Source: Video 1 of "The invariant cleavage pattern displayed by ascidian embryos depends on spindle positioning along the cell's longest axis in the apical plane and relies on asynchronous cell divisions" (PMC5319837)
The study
The authors image living embryos of the ascidian Phallusia mammillata, whose early divisions follow the same pattern in every individual, and use a computational model based on cell shape to ask what sets the orientation of the mitotic spindle in each cell.

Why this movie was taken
It is part of the basic description of divisions in an unmanipulated embryo, with no treatment beyond injection of the marker RNAs. MAP7::GFP (green) labels microtubules and mitotic spindles; H2B::mRfp1 (red) labels DNA. Single panel, labelled "Animal": the view is of the animal hemisphere, which is the ectoderm. The caption says the movie covers the mitoses of the 24-32 cell stage and the 44-64 cell stage. Z-stacks were taken 2 min apart; imaging in the study was done at 19°C. No clock or scale bar is seen in the first and last frames, and it is not stated whether each frame is a projection or a single plane.

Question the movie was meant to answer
How are the mitotic spindles of the ectoderm cells positioned and oriented over the course of each division, and does this differ between cells?

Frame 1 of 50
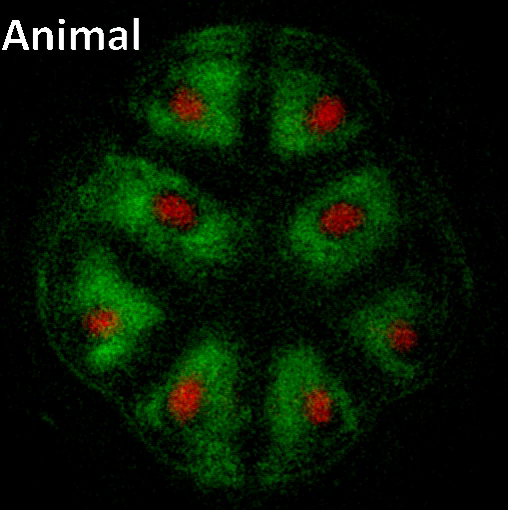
The eight cells here are the presumptive ectoderm of a *Phallusia* embryo, arranged in four left-right pairs across the midline. Ascidian cleavage is invariant, so each cell has a predictable position, shape and division axis, and its mirror partner serves as an internal comparison. Eight animal cells fit either the 16-cell or the 24-cell stage: in ascidians the vegetal cells divide first from the 16-cell stage on, giving 24 cells, and the animal cells then follow (PMC8718802).

In a typical division, duplicated centrosomes separate around the nucleus and nucleate asters. These become the poles of a spindle, whose axis sets the cleavage plane. Asters pulled through the cytoplasm or from the cortex can sense cell shape, so spindles often follow the long axis, though cortical cues can override this. The movie asks when each spindle takes up its axis and whether all ectoderm cells do so alike.

The cells have not yet built spindles. H2B fills compact, rounded or oval nuclei with no metaphase plates, which suggests interphase or early prophase. MAP7 marks broad perinuclear microtubule clouds. In the enlarged upper cell, two denser regions flank the nucleus, probably asters around separated centrosomes, hinting at a future spindle axis. Elsewhere the clouds are less clearly bipolar, possibly because of focal depth.

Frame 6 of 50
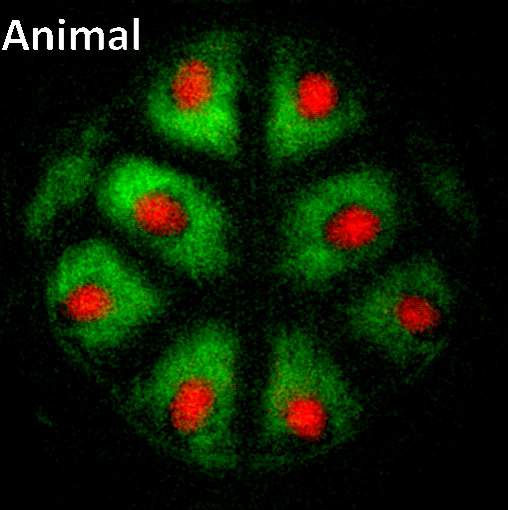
All eight ectoderm cells are still in interphase and are growing their nuclei. Over roughly 10 minutes each nucleus enlarges about 1.4-1.9-fold in projected area, in every mirror pair, and its H2B signal strengthens. Nuclear import and DNA replication, with new histone incorporated into chromatin, would explain this; continued translation of the injected RNA, or a shift in focus, could add to the brightness. No chromosomes have condensed into plates and no spindle is visible, so my earlier option of early prophase now looks unlikely for frame 1.

Most nuclei also drift outward within their cells. In the anterior, lateral and posterior pairs they settle nearer the embryo's edge, with MAP7 two or more times stronger on the side facing the animal centre. Forces from interphase microtubules probably hold these nuclei off-centre. The middle pair is different: MAP7 wraps more of the nucleus and is densest along its anterior or outer side. In the enlarged upper cell, the two MAP7 densities flanking the nucleus have blended into a more continuous, lopsided cloud, so they do not yet define a spindle axis; they may have been focal sections of an interphase array.

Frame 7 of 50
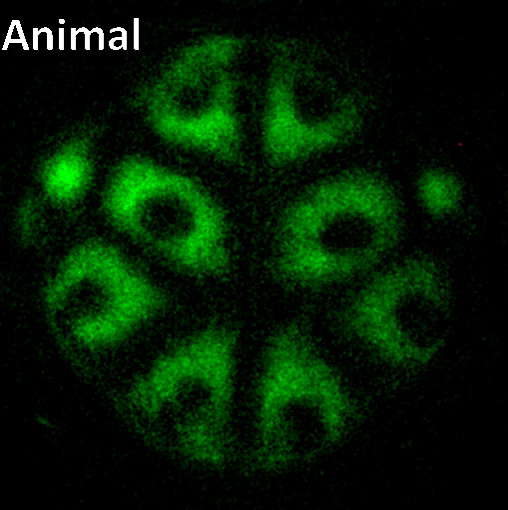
The eight ectoderm cells are still in interphase or at most early prophase. MAP7 stays out of a rounded region in each cell where the nucleus lay, so the nuclear envelopes are probably intact and no spindle has formed. H2B vanishes from all eight cells within one interval, which must be a lost channel, since chromatin could not disappear while the nuclear outlines persist.

The MAP7 clouds still lie toward the animal centre in the anterior, lateral and posterior pairs. In the middle pair, they are denser at the two ends of the nucleus, which could be separated centrosomes, but these are not discrete asters.

The clearer change is in the lateral cells beyond this ring: a diffuse or faint signal becomes a compact MAP7 focus on both sides at once. These neighbours, probably deeper vegetal cells, may be assembling spindles ahead of the ectoderm, though without H2B I cannot confirm it. If so, the vegetal 16-24-cell divisions are still under way, and the embryo is only now passing from 16 to 24 cells.

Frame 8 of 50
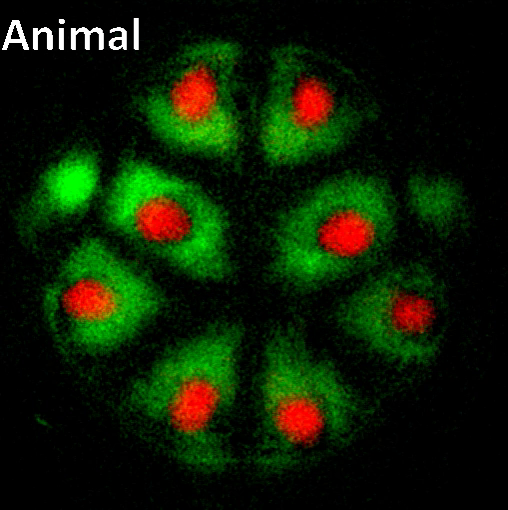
The eight ectoderm cells have still not entered mitosis. H2B returns in all of them as smooth, rounded nuclei filling the spaces that MAP7 avoided, so the chromatin was there throughout and frame 7 was indeed a lost channel. No chromosomes have gathered into plates, though early prophase condensation could be missed at this resolution.

In the middle pair, MAP7 has concentrated slightly near the nucleus on the side toward the animal centre, at mirror-image positions, and a broader density lies on the opposite, outer-anterior side in both cells. These may be regions of separated centrosomes recruiting microtubules before spindle assembly. They suggest a provisional, mirror-image axis, but neither end is a discrete aster, and an elongated cell around a round nucleus would give a similar pattern.

The lateral neighbours no longer match: one keeps a bright, slightly broader MAP7 mass, while its partner's has become faint and diffuse. Neither shows H2B, which weakens my suggestion of whole spindles; the masses may be asters or spindle poles, with chromosomes out of focus and the embryo slightly tilted.

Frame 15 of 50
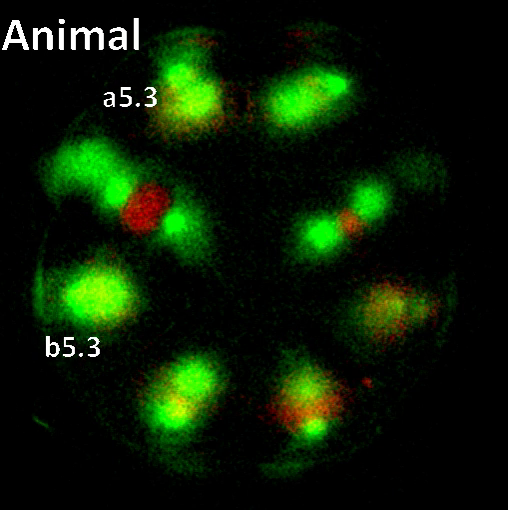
The ectoderm enters mitosis, rapidly and nearly together. All eight cells stay in interphase for most of this interval; then, within about two frames (nominally 4 min), their broad MAP7 clouds collapse into compact foci, usually paired. Mitotic kinases probably dismantle the interphase array while the centrosomes nucleate more, shorter microtubules. H2B spreads into a haze in several cells, consistent with nuclear envelope breakdown releasing unbound histone.

Mirror partners differ slightly in timing. In the middle pair (a5.4, if the labels mark the anterior and lateral cells), one cell shows paired asters first and now holds compact chromatin between its poles, while its partner's nucleus is still large. Yet their axes are mirror images, close to each cell's long axis. In the less advanced partner, the poles already flank an apparently intact nucleus, so the axis can be set before the spindle forms. The a5.3 axes are also roughly mirrored; in b5.3 the poles overlap too much to read.

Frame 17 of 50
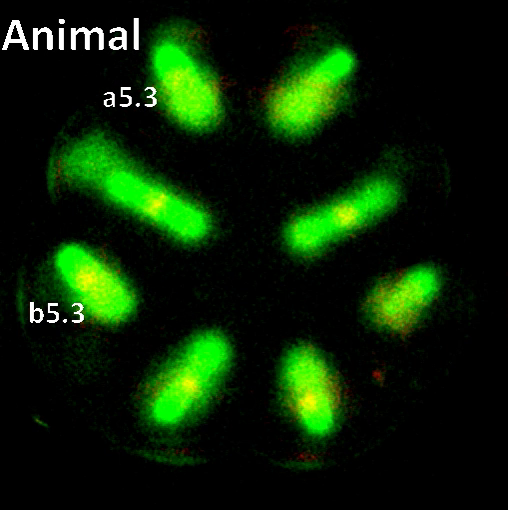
All eight ectoderm cells now carry bipolar spindles, and over nominally 4 min the cells differ in when these take their axis. In the a5.4 pair the lagging cell loses its nucleus within one frame and catches up: MAP7 foci become a continuous rod with compact H2B midway, as in its partner. This suggests metaphase; no chromatin has separated. Its axis stays within a few degrees of that set before nuclear breakdown, and the posterior pair also hardly turns.

The b5.3 spindles instead rotate in mirror-image directions, from nearly transverse to oblique, by roughly 30° in one cell and 50° in the other, though the larger value starts from a short, rounded profile. One a5.3 spindle turns about 20° while its partner hardly turns. Whole-embryo rotation cannot explain this, although poles tilting through focus could exaggerate it. Astral microtubules, pulled by cortical or cytoplasmic dynein, probably turn these spindles toward each cell's long axis. So my suggestion that the axis is set before spindle assembly holds for a5.4, not for every ectoderm cell.

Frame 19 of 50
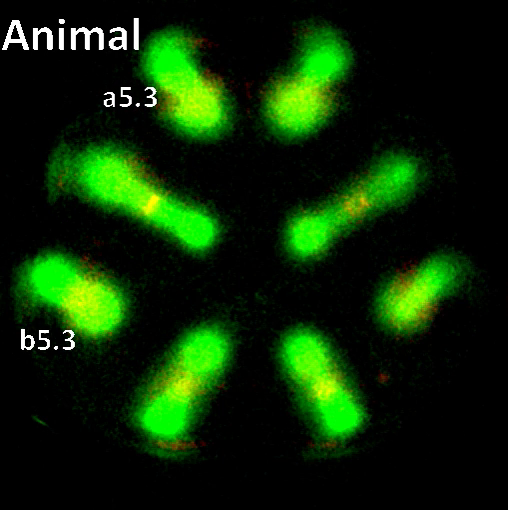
The ectoderm spindles are lengthening and their asters growing, the step that carries the poles toward opposite sides of each cell. In the a5.4 and posterior pairs, smooth MAP7 rods become dumbbells with swollen poles and a narrower middle; the spindle of the unlabelled a5.4 cell lengthens by roughly a third. In one a5.4 cell, H2B tightens into a thin plate across the spindle axis, which supports metaphase there; no cell clearly shows two separated chromatin masses. Falling Cdk1 activity may already let astral microtubules grow as anaphase approaches, with cortical or cytoplasmic dynein pulling on them, but H2B cannot confirm this.

Smaller turns continue during elongation. One a5.3 spindle turns about another 12° while its partner stays put, which brings that pair into mirror-image alignment. One posterior spindle swings a little over 10°, but only in the last frame, so it could be a brief wobble. One b5.3 spindle turns about 10° back toward transverse while its partner barely moves. Their short, overlapping profiles suggest tilt in depth, making b5.3 angles less certain. Axes that looked nearly settled at frame 17 were therefore still adjustable.

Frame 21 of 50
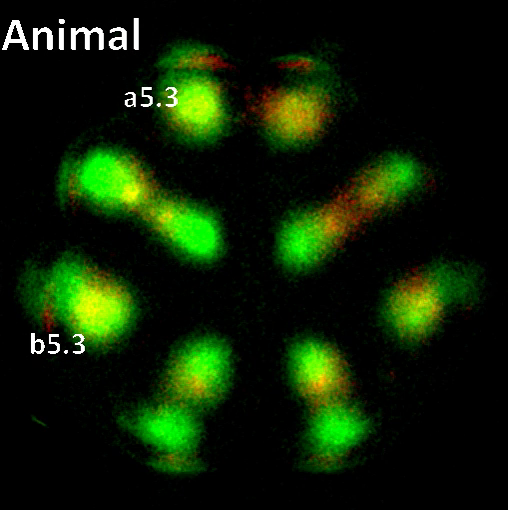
The ectoderm cells enter anaphase, most readably in the a5.4 pair. In one a5.4 cell the metaphase plate splits into two nearby chromatin masses and then, nominally 2 min later, they lie about twice as far apart. Its partner is slightly ahead: at the first of these time points its two H2B masses are already nearly twice as widely separated, and haze then fills the spindle between them. In both cells the poles separate less than the chromatin does, so chromatids are mainly moving toward them (anaphase A), probably as cohesin is cut and kinetochore microtubules shorten.

The a5.4 axes hold within a few degrees, so chromosome separation follows the direction already set. The posterior spindle that swung at frame 19 returns to its earlier axis, so that turn was a brief wobble. In this pair MAP7 thins between enlarging asters, as expected when spindles become anaphase arrays; no furrow can be judged without a membrane marker.

In a5.3 and b5.3, the outer pole fades on both sides while the inner mass becomes rounder. These spindles probably tilt deeper into the embryo, strengthening the depth-tilt reading for b5.3 and making the a5.3 in-plane angles at frame 19 less reliable too.

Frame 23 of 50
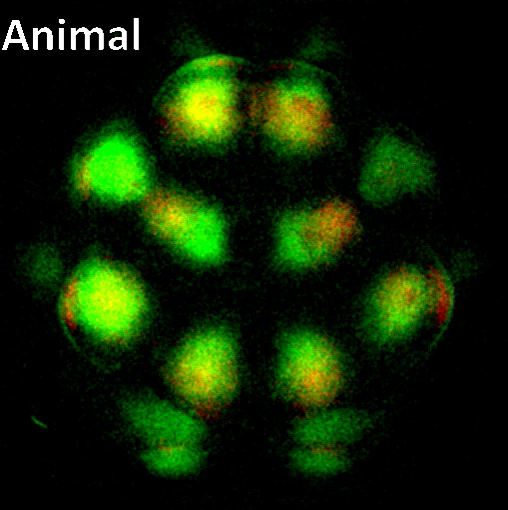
The ectoderm cells are leaving mitosis: spindle midzones come apart and each pole organises its own daughter array. In both a5.4 cells, the bridge between the poles first fills with hazy H2B, then breaks into two MAP7 masses across a narrow gap. A furrow has probably cut between them, though no membrane marker confirms it. The inner daughters carry H2B on the side facing their sister and MAP7 on the polar side, as expected when chromatin trails its centrosome. The poles barely move farther apart and their axes shift only a few degrees, so the early a5.4 axis is carried through to daughter placement.

The posterior pair also separates, its outer masses dimming and broadening. In a5.3 and b5.3, only the large inner masses are clear, so their sisters probably lie deeper or toward the margin. H2B crescents at the b5.3 edge could be those sisters or underlying cells distorted at the curved surface.

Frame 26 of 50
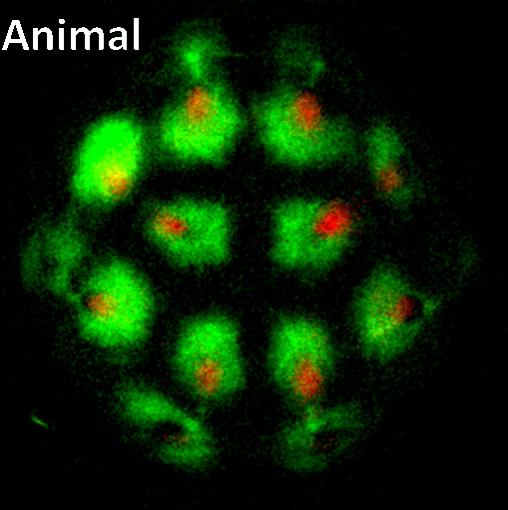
The ectoderm cells are completing division and returning to interphase. Over nominally 6 min, hazy H2B gathers into compact nuclei, probably as envelopes re-form and import resumes, while MAP7 spreads from dense polar masses into broad arrays.

MAP7 also narrows into bright necks between the inner anterior, posterior and one b5.3 daughter and fainter masses at the margin. These are probably midzone remnants pinched by furrows, marking cytokinetic bridges. They support marginal sisters for a5.3 and b5.3; the b5.3 crescents and thin edge arcs fade as these connections appear, so the crescents were probably dividing-cell chromatin rather than underlying cells.

Clear a5.4 nuclei lie on facing sides of sister cells, and the other inner nuclei likewise sit toward the bridge, with MAP7 toward the animal centre. This resembles frame 6, so the off-centre nuclei there may partly have been a legacy of the preceding division rather than active displacement alone. Mirror partners again match closely despite their different spindle routes.

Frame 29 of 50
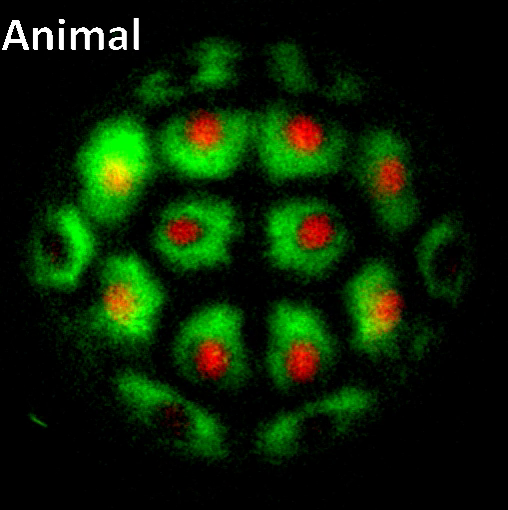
The ectoderm cells are settling into interphase at what is probably the 32-cell stage. Over nominally 6 min, nuclei become rounder and their H2B brighter; clear growth in size is so far limited mainly to the inner b-line cells. Continued import and chromatin decondensation would explain this, with possibly early DNA replication. No spindles or discrete asters are visible.

The bright MAP7 necks between sisters disappear, suggesting that midzone remnants have disassembled. Interphase arrays now reach around the nuclei, including the side facing the sister, and several nuclei move inward from the old bridge. This is clearest in the inner a5.4 daughters, and probably reflects microtubules and dynein recentring them. These nuclei thus partly lose their inherited offset, weakening my suggestion that such a legacy explained frame 6, where nuclei drifted outward.

The anterior inner cells broaden against each other as the inner ring draws together front to back by roughly 15%, probably as cells flatten after mitotic rounding. Marginal MAP7 rings or bands surround dark, nucleus-sized spaces with only faint H2B; those flanking both inner b5.3 daughters support marginal sisters there, bringing the likely total to sixteen ectoderm cells.

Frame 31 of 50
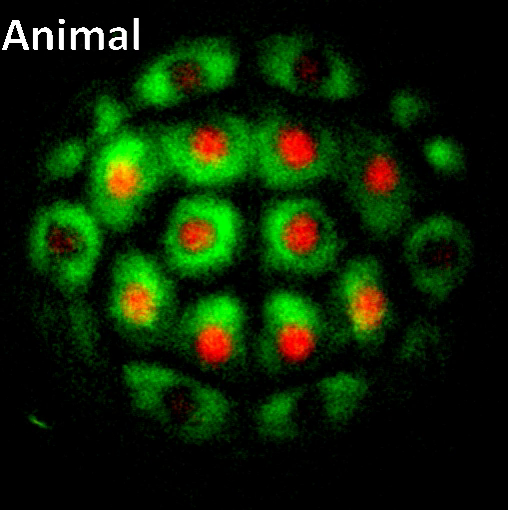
The ectoderm cells remain in interphase, and their nuclei settle into different positions rather than all recentring. In the central pair (inner a5.4 daughters), nuclei move toward the midline faster than their cells do over nominally 4 min, and MAP7 surrounds them almost completely, as expected if microtubules and dynein are still centring them. The posterior pair instead keeps nuclei at the outer side with a dense MAP7 cap toward the animal centre, as in frame 6. My frame 29 idea of recentring therefore does not hold for every cell. H2B fills smooth nuclei, with no plates or spindles.

The inner cells draw together while marginal cells become clearer; the anterior pair now shows MAP7 around faint nuclei, supporting a5.3 sisters there. Compaction could contribute, but a deeper optical section through cells that taper inward would give both changes. Paired MAP7 masses also appear anterolaterally on both sides, probably in vegetal-lineage neighbours; without H2B, they could be interphase flanks or early spindle poles.

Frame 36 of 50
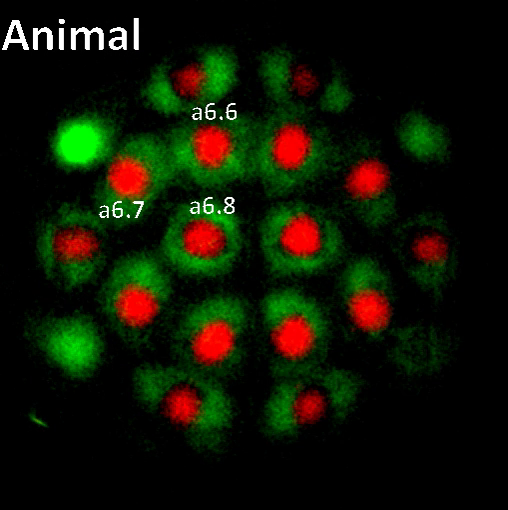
The sixteen ectoderm cells continue interphase while neighbouring cells probably enter mitosis ahead of them. Over nominally 10 min, ectoderm nuclei enlarge and H2B strengthens without forming plates, as in the previous cycle. All sixteen nuclei are now visible, confirming the marginal sisters, and the labels fit the lineage: a6.8 and a6.7 are the inner and outer daughters of a5.4.

The anterolateral neighbour on the labelled side builds one intense MAP7 mass; its counterpart brightens, then fades. A posterolateral one follows more slowly on the labelled side. These are probably vegetal-lineage cells assembling asters or spindle poles, starting the divisions toward 44 cells, though no H2B confirms it.

In a6.8, MAP7 encircles a centred nucleus, whereas the inner b-line nuclei stay off-centre. MAP7 flanks the nuclei of the anterior and posterior marginal cells, possibly marking centrosome regions but not yet a spindle axis. Ectoderm MAP7 dims generally, perhaps through array remodelling, bleaching or focal change.

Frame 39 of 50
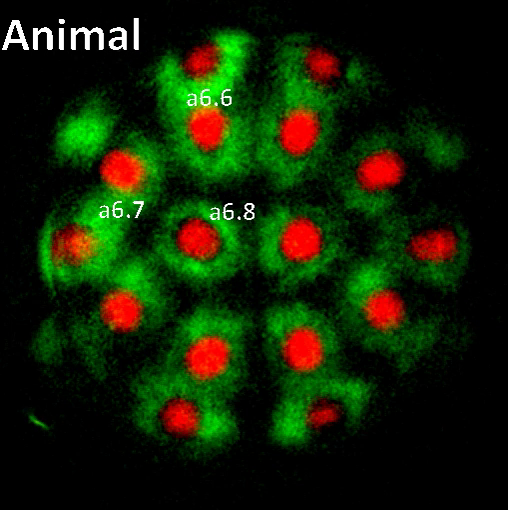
The sixteen ectoderm cells stay in interphase while their vegetal-lineage neighbours probably finish mitosis. Over nominally 6 min, the posterolateral neighbour's compact MAP7 mass broadens sideways and then breaks into faint patches, while the intense anterolateral one dims and spreads. This fits mitotic asters dispersing near the 44-cell stage, though without H2B a focal shift remains possible.

The ectoderm nuclei remain smooth, with no plates or spindles. Rows move apart front to back, by roughly a tenth between the marginal rows and a sixth between the inner ones, and a6.6 lengthens along that axis. Ectoderm cells may be spreading as neighbours relax from rounding, or the section may have changed depth.

The innermost posterior nuclei, off-centre until now, become nearly centred as MAP7 extends around them, while the inner b5.3 daughters keep theirs at the outer side. The a6.7 nuclei shift outward, and MAP7 joins on the inner side of the anterior marginal nucleus next to labelled a6.6. The a6.8 nuclei stay surrounded by MAP7, so nuclear position still differs between cells before any spindle axis exists, but fewer cells are off-centre than at frame 36.

MAP7 brightens again in several ectoderm cells, so bleaching does not explain the dimming at frame 36.

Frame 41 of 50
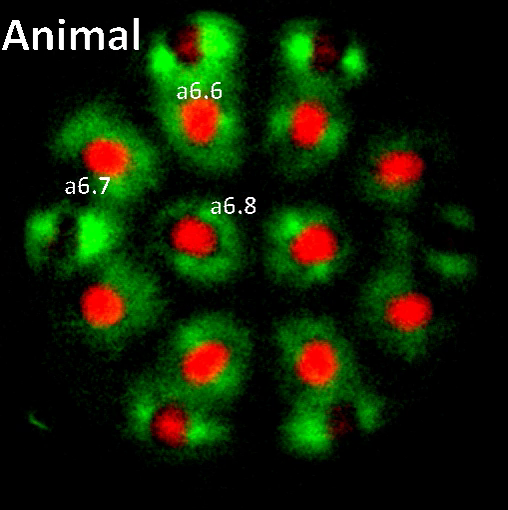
The ectoderm cells are probably entering prophase, led by the marginal cells. Mostly in the second half of this nominal 4 min, their MAP7 gathers into paired masses around nuclear spaces, clearest in the anterior marginal pair (probably a6.5), as centrosomes mature and interphase arrays reorganise. H2B fades there, nearly vanishing in the lateral pair. Envelope breakdown or nuclei leaving focus could explain this, but the remaining MAP7-free spaces mean microtubules have not yet filled the nuclear region.

The inner nuclei remain compact and bright. MAP7 foci begin to flank a6.6, most clearly transversely in its unlabelled partner; in the partner of a6.8, they lie oblique and off-centre, suggesting incomplete centrosome separation. These are provisional axes. The lateral marginal axes are not mirrored: one runs inner-to-outer, the other front-to-back, perhaps through tilt.

The ectoderm continues to spread outward. The labelled-side anterolateral mass becomes continuous with a6.7's array, so my vegetal assignment there is less secure.

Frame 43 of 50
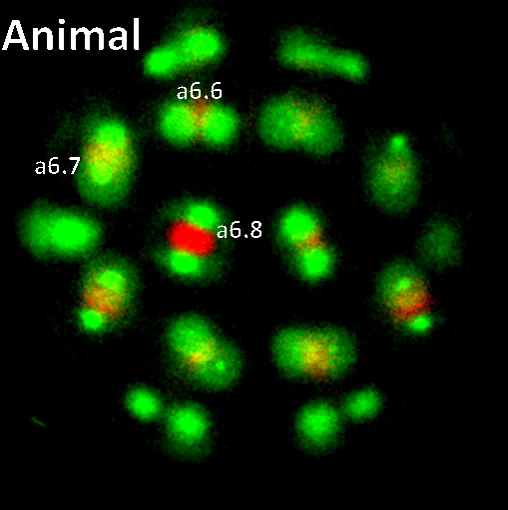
The ectoderm enters mitosis as a staggered wave, marginal cells leading, and most spindles form along axes their centrosomes already marked. Within nominally 2 min, paired MAP7 foci flank the inner nuclei, several of which flatten between them, probably squeezed by asters. Over the next 2 min H2B falls from compact nuclei to haze in all but one inner cell, as expected when nuclear envelopes break down. The anterior marginal foci join into rods, so their spindles are ahead.

Labelled a6.8 lags, keeping compact H2B between its poles while its partner has lost its nucleus. Their axes are nevertheless near mirror images and roughly front-to-back, with little turning in the partner since frame 41. Both a6.6 axes lie nearly transverse and both a6.7 axes front-to-back, so neighbours choose different directions before assembling spindles, unlike the rotating b5.3 spindles. The innermost posterior pair is less matched: one oblique, one transverse. The mismatched lateral marginal axes cannot be rechecked, because one now shows a single faint mass.

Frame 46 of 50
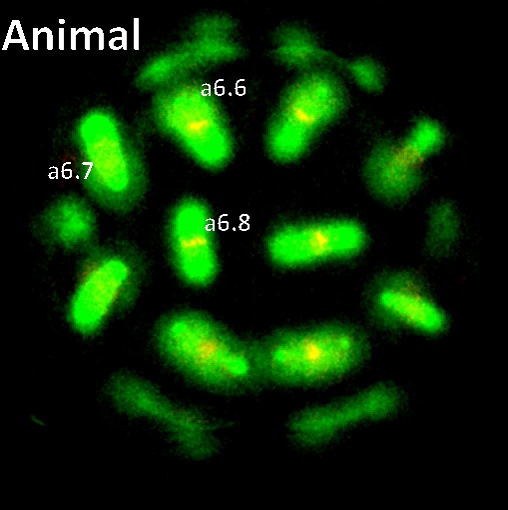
The inner ectoderm cells reach metaphase and turn whole spindles, so the axes their centrosomes marked at frame 43 were only starting positions. Labelled a6.8 loses its nucleus, and both a6.6 and a6.8 pairs now show compact or plate-like H2B across MAP7 rods. Both a6.6 axes stay near transverse for nominally 2 min, then swing 45-55° as mirror images, inner poles moving toward the animal centre. Their plates turn with them, so these are rotations of assembled spindles, probably by dynein pulling astral microtubules. Cell shape could guide this, but outlines are invisible.

The a6.8 partners diverge: the earlier one turns roughly 75°, ending near transverse, while the labelled cell turns only about 30° and stays front-to-back. Its later start may mean it is still turning. The a6.7 axes tilt by about 30° as mirror images, and the innermost posterior pair becomes better matched. The other b-line inner cells do the opposite: one spindle hardly turns, while its partner's swings about 35°.

Anterior and posterior marginal spindles lengthen, thin and flare at their ends, probably in anaphase, though H2B cannot confirm separation.

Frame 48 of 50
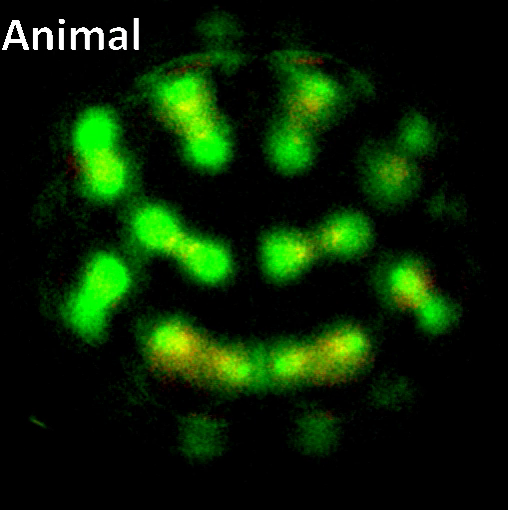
The inner ectoderm cells pass from metaphase into anaphase, and their spindles approach mirror-image axes before or as chromatids separate. Labelled a6.8 was indeed still turning at frame 46. Its spindle swings about 40° in nominally 2 min with the H2B plate intact and perpendicular to the axis, then only about 10° more as the plate splits. Its partner, one step ahead, separates its chromatin first and turns about 10° further in the direction it was already going, so the apparent divergence mostly reflected timing. Astral pulling by dynein probably finds the same stable axis in both; cell shape is a likely guide but cannot be seen.

The a6.6 axes turn slightly further as mirror images while H2B separates. The innermost posterior cells likewise split their chromatin and converge on matching, near-transverse axes. The inner b5.3 daughter that swung at frame 46 turns back by about 20°, again closer to its partner's mirror image.

Marginal cells remain ahead: the posterior spindles break into separate MAP7 masses that dim, supporting my anaphase reading and suggesting telophase, though some dimming may be loss of focus.

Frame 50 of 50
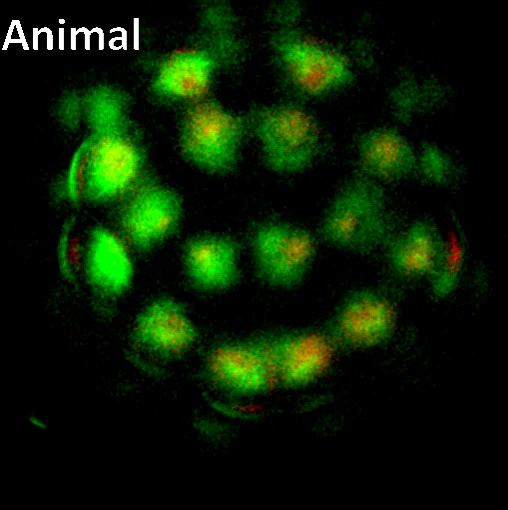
The ectoderm cells separate into daughters, and the axes reached by spindle rotation now set where those daughters lie. In both a6.8 cells, the MAP7 bridge breaks within nominally 2 min, leaving two polar masses with compact H2B on their facing sides; MAP7 then broadens and dims as asters probably become interphase arrays. The a6.6 and innermost posterior cells also resolve into separate masses with hazier, rounder H2B, consistent with nuclei beginning to re-form. Furrows have probably cut between sisters, but membranes are unseen.

The earlier a6.8 partner's daughters shift about 10° further, nearer the mirror image of the labelled pair, which supports timing as the source of the divergence. Laterally, outer MAP7 masses fade and H2B crescents appear or strengthen at the margin, probably deeper sisters' chromatin distorted by the curved surface.

Across both cycles, then, some axes are set before spindle assembly, others by rotation, with mirror partners usually converging. The movie ends before every cell has clearly completed division to the 64-cell stage.

